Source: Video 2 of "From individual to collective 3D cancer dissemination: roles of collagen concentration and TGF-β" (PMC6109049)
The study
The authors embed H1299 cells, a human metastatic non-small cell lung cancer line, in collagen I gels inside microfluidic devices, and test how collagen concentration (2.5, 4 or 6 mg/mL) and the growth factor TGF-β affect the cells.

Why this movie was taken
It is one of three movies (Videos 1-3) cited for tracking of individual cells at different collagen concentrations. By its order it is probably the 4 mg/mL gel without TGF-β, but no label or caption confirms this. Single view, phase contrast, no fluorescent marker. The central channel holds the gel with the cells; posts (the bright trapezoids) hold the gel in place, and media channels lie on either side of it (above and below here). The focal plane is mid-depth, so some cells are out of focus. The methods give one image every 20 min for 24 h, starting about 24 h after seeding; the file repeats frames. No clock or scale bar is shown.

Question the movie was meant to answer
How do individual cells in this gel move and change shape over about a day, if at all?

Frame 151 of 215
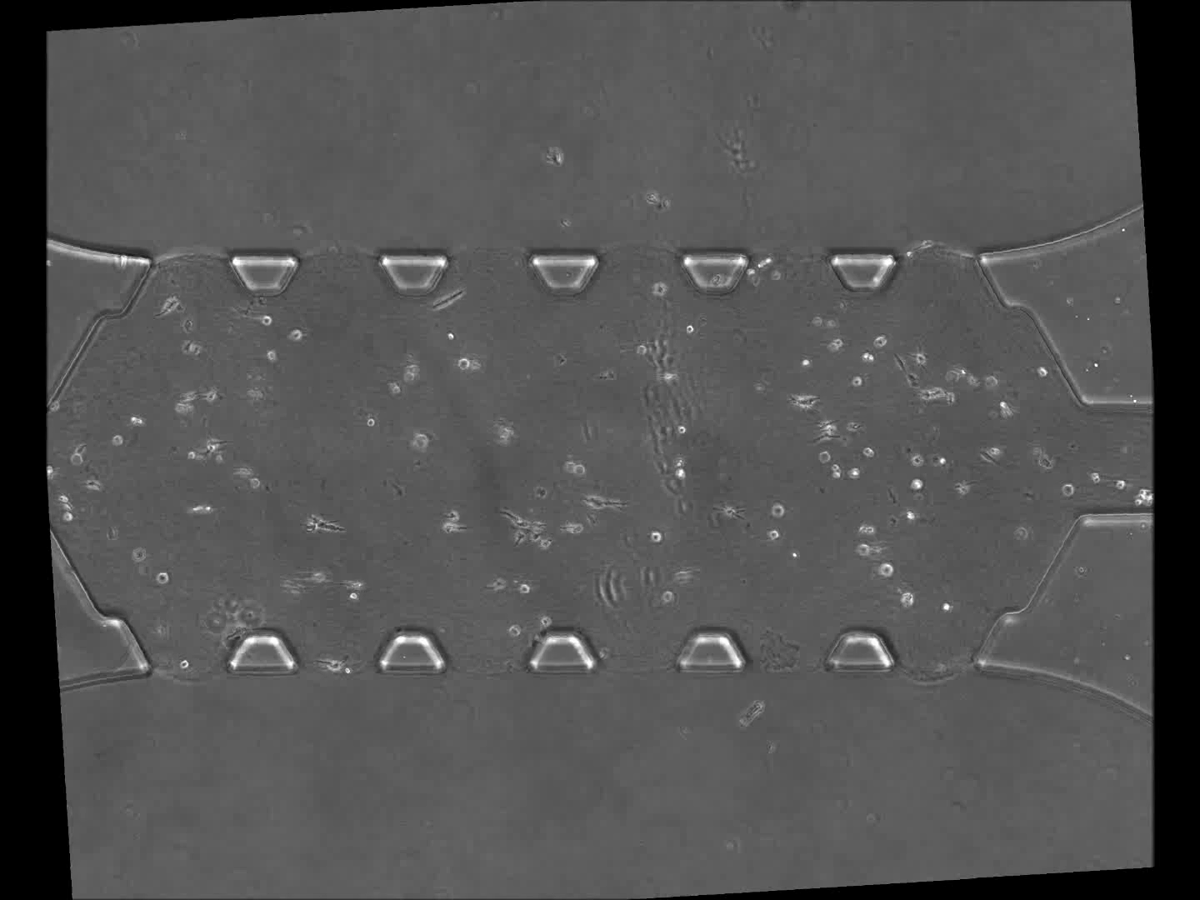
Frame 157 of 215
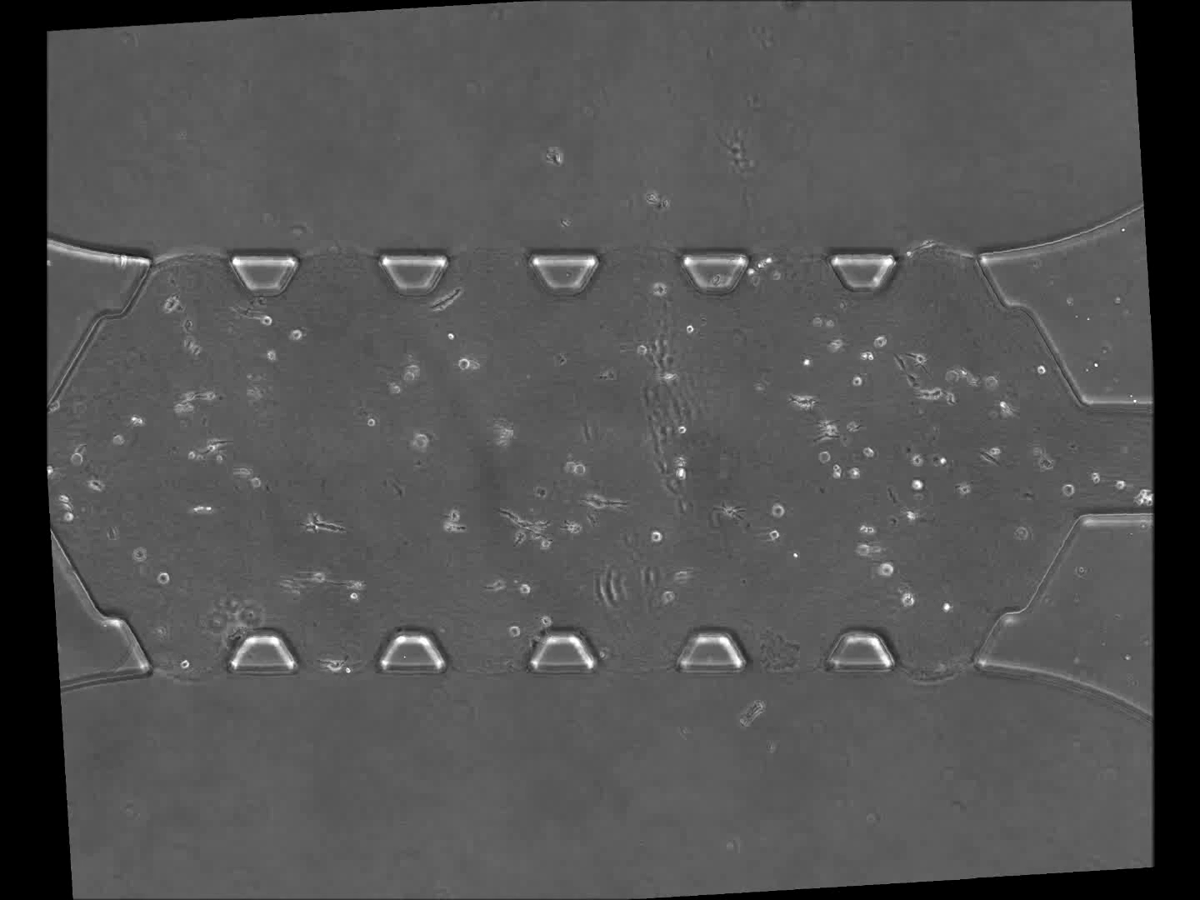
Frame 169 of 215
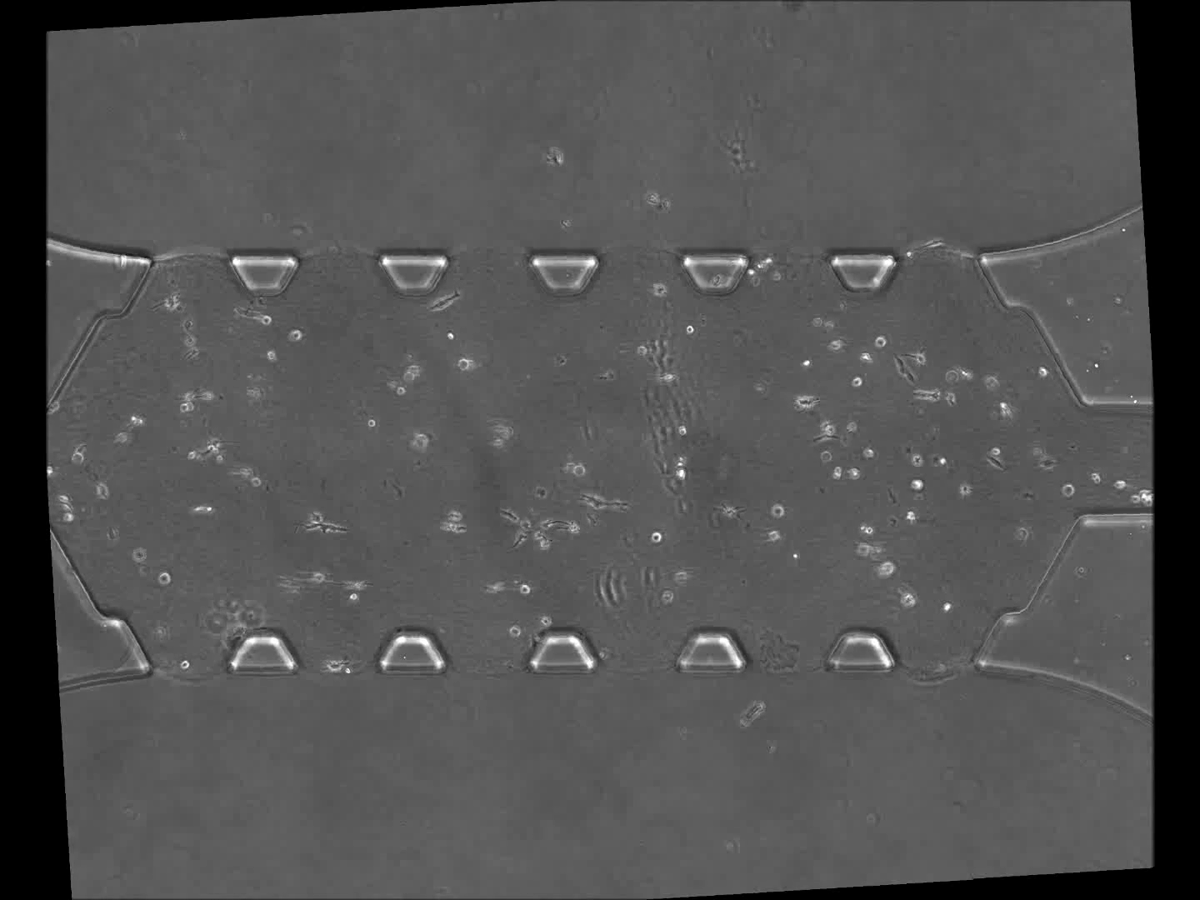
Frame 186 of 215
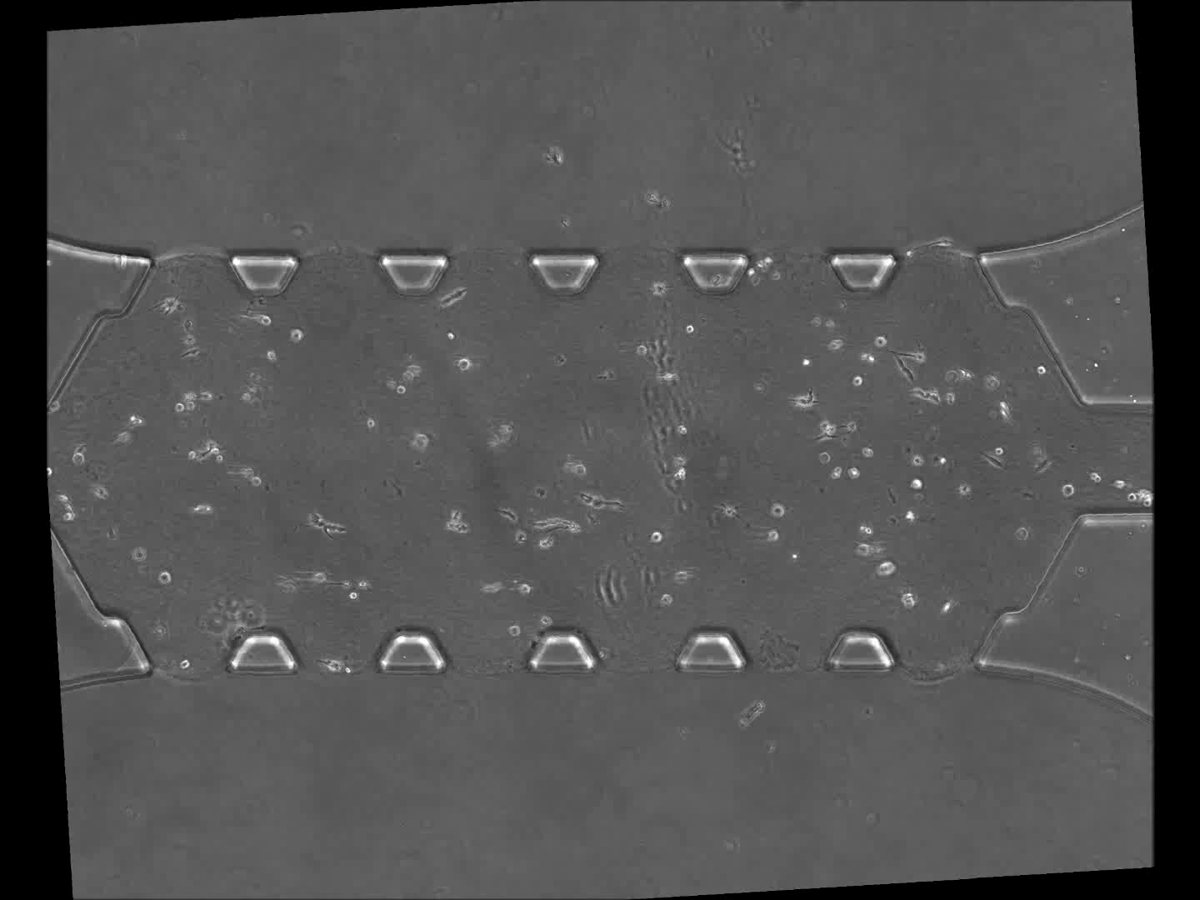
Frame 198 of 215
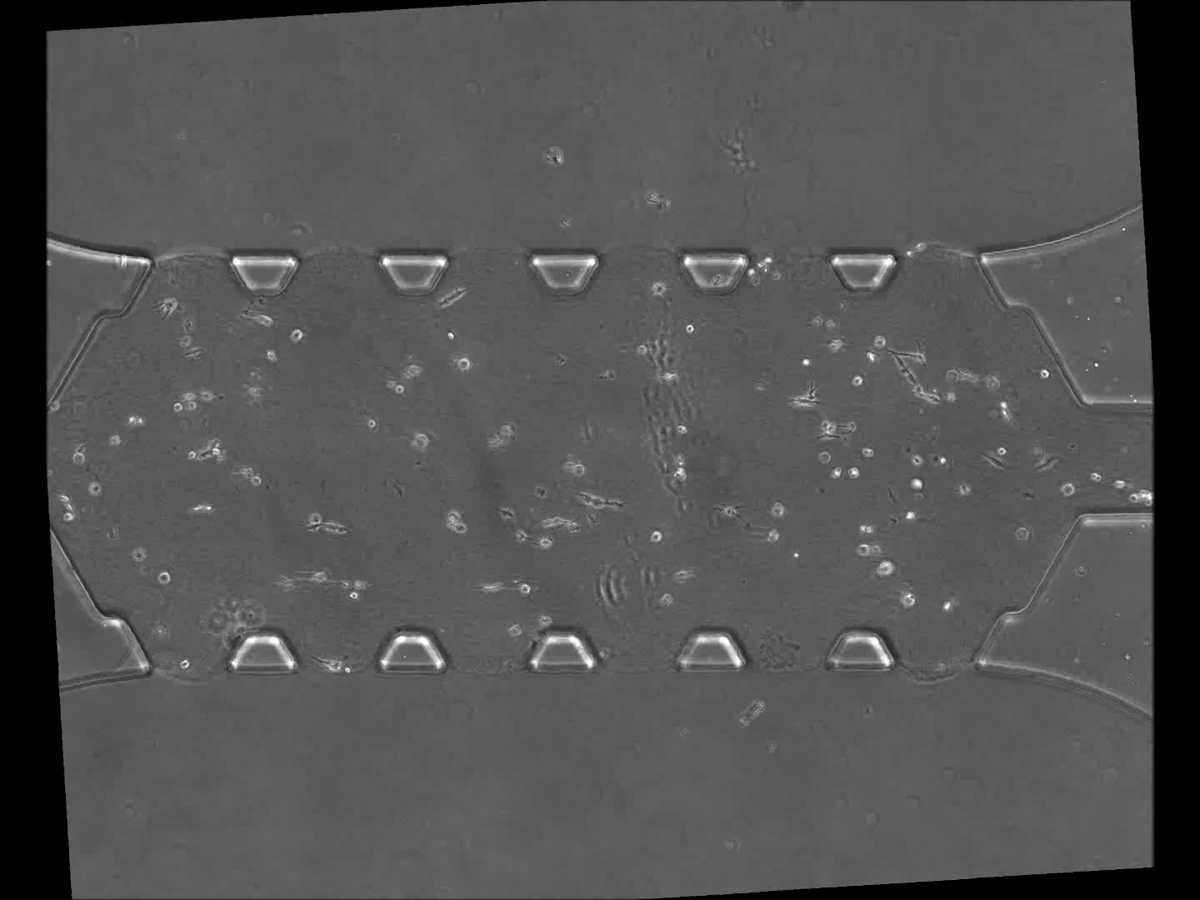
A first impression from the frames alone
Separate cells build a branching chain through successive links, without moving their bodies together. Seen: after a probable division, an oblique spindle forms a forked contact with its neighbour. The neighbour then sends a long process past the spindle's upper end (frames 175-193), the spindle's lower end reaches the cell below (by about frame 193-198), and that cell stretches to another round cell (by 207). The chain lasts to the last image shown while its bodies stay in place. Inference: the processes may follow collagen pulled taut between cells, so each link could make the next more likely. This would be mechanically guided networking instead of collective migration, in a line usually treated as migrating individually.

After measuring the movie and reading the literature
Neighbouring cancer cells touch, part and touch again
Four neighbouring lung cancer cell bodies in a collagen gel do line up as a forked chain at the end of one movie, but all three links had an earlier contact or near-contact that was lost, and nothing in the movie shows that the gel guided them or that one link led to the next.

The tests that would decide the proposed mechanism could not be run. Collagen was not imaged, there is one focal plane and no membrane marker, and one chain cannot show that one link favours the next. What follows concerns what is seen.

At the end of the movie four neighbouring bodies do look like a forked chain. A rounded cell seems to divide at about frames 134-143, its product stretches into an oblique spindle, the cell above sends a long process past the spindle's tip, and the spindle, the cell below and a round cell come into line. Bridge signals rise at all three gaps. Three of the four bodies shift by a pixel or less, one of them on a weak match; the lower cell changes shape too much to say.

The story of new, successive links needs correcting. In 3 of 3 links an earlier contact or near-contact had been lost: the upper process crossed the spindle's precursor at 14-23 and withdrew, the spindle approached the lower cell at 151-156 and drew back, and the round cell had been continuous with the lower cell until about 151. At a fixed threshold the chain is a single object in only 1 of 18 images, frame 207, and is in two pieces at 211. A second chain, present at the start, breaks up or rearranges by the end.

Some measurements go against a purely casual reading. Objects longer than 30 pixels rise from 3 to 10 in this movie and from 11 to 24 in Video 1, but only from 2 to 3 in Video 3. The 107-pixel chain was not matched in 60 random scatters of split objects, and counts over 30 pixels slightly exceed that null. Over 40 and 60 pixels the late images are within chance (P about 0.2). My earlier version of this test included posts and cropped the chain, and is withdrawn.

I conclude that close neighbours which elongate over the day, divide in place, and reversibly extend processes explain this best (about 65%); sister cells may account for some links and overlap in depth for others. Fibre guidance remains possible (about 15%) but untested.

The paper uses this movie only for speed. Its text, and the figures viewed (1, 2, 3, 7, 8), do not report chains of single cells. Networks of cancer cells in dense collagen (PMC5698427) and joining of neighbours where collagen is aligned (PMC3972096) are already described. What is left is one example of reversible linking in H1299 cells.

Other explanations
1. Taut collagen guides processes so each link favours the next (first reader). About 15%. Untested: matrix not imaged. For: rising number of long objects; the 107 px chain exceeds random scatter (0 of 60); pale tracts between some cells in Video 1. Against: no tract visible here before contact; 3 of 3 links had been lost before; 1 of 2 chains dissolved. U's process at 181-211 ends about 10 px above where it ended at 14, so it does not retrace one track (by eye).
2. Overlap in projection at different depths. About 25% for at least one link; can coexist with the best explanation. For: at 211 Sp is dark with little halo (max 158) while U, L, R and the ring cell reach 176-226. Brightness also depends on shape, so this is weak. Against: processes grow and end near neighbours.
3. Sister cells that stay or rejoin. About 50% for L-R and for the two lobes of the spindle; can coexist. For: R was continuous with L; the paper's clusters are mostly monoclonal (Fig 2E). Against: no mitosis giving R was resolved.
4. Drift, focus or compression. Under 3%: two neighbouring cells shift 0 px, and changes fall on true image steps.

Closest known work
PMC5698427 (opened, selected passages), nearest: MDA-MB-231 and HT-1080 in 3D collagen; at 6 mg/mL, after one division, cells migrate persistently and by one week form interconnected networks, which the authors say do not appear to be caused by alignment along fibres. Same: cancer cells, 3D collagen, division before elongation, multicellular networks. Differs: other lines, migration-driven, a week; here bodies mostly stay put and links come apart within hours.

PMC3972096 (opened, selected passages): MCF10A in collagen with collagen imaged; strong fibre alignment around protrusions and an increased tendency of neighbours to join. Same: the proposed mechanism. Differs: normal breast epithelium, days, matrix imaged.

PMC5635002 and PMC3382645 (search abstracts only): cells remodel collagen irreversibly or at long range; their abstracts do not describe chains of this kind.

Left as new: one H1299 example of links lost and re-made, in one movie.

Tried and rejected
- My own first long-object counts and scatter test are withdrawn for the main movie: the region included the lower posts and cut off most of the chain. The counts for Video 3 in a check also included posts. A check replaces them with post-free regions that contain the chain.
- Scattering whole objects is uninformative: the chain is itself one of the scattered objects. Only the split version is used. Splitting also cuts single elongated cells, so that null is biased towards short objects.
- Retracing of an old path by U's process: dropped, the tips differ by about 10 px.
- Drift, focus and codec keyframes as the cause: rejected.
- A check returned no output.
- Searches in checks gave little of direct use.

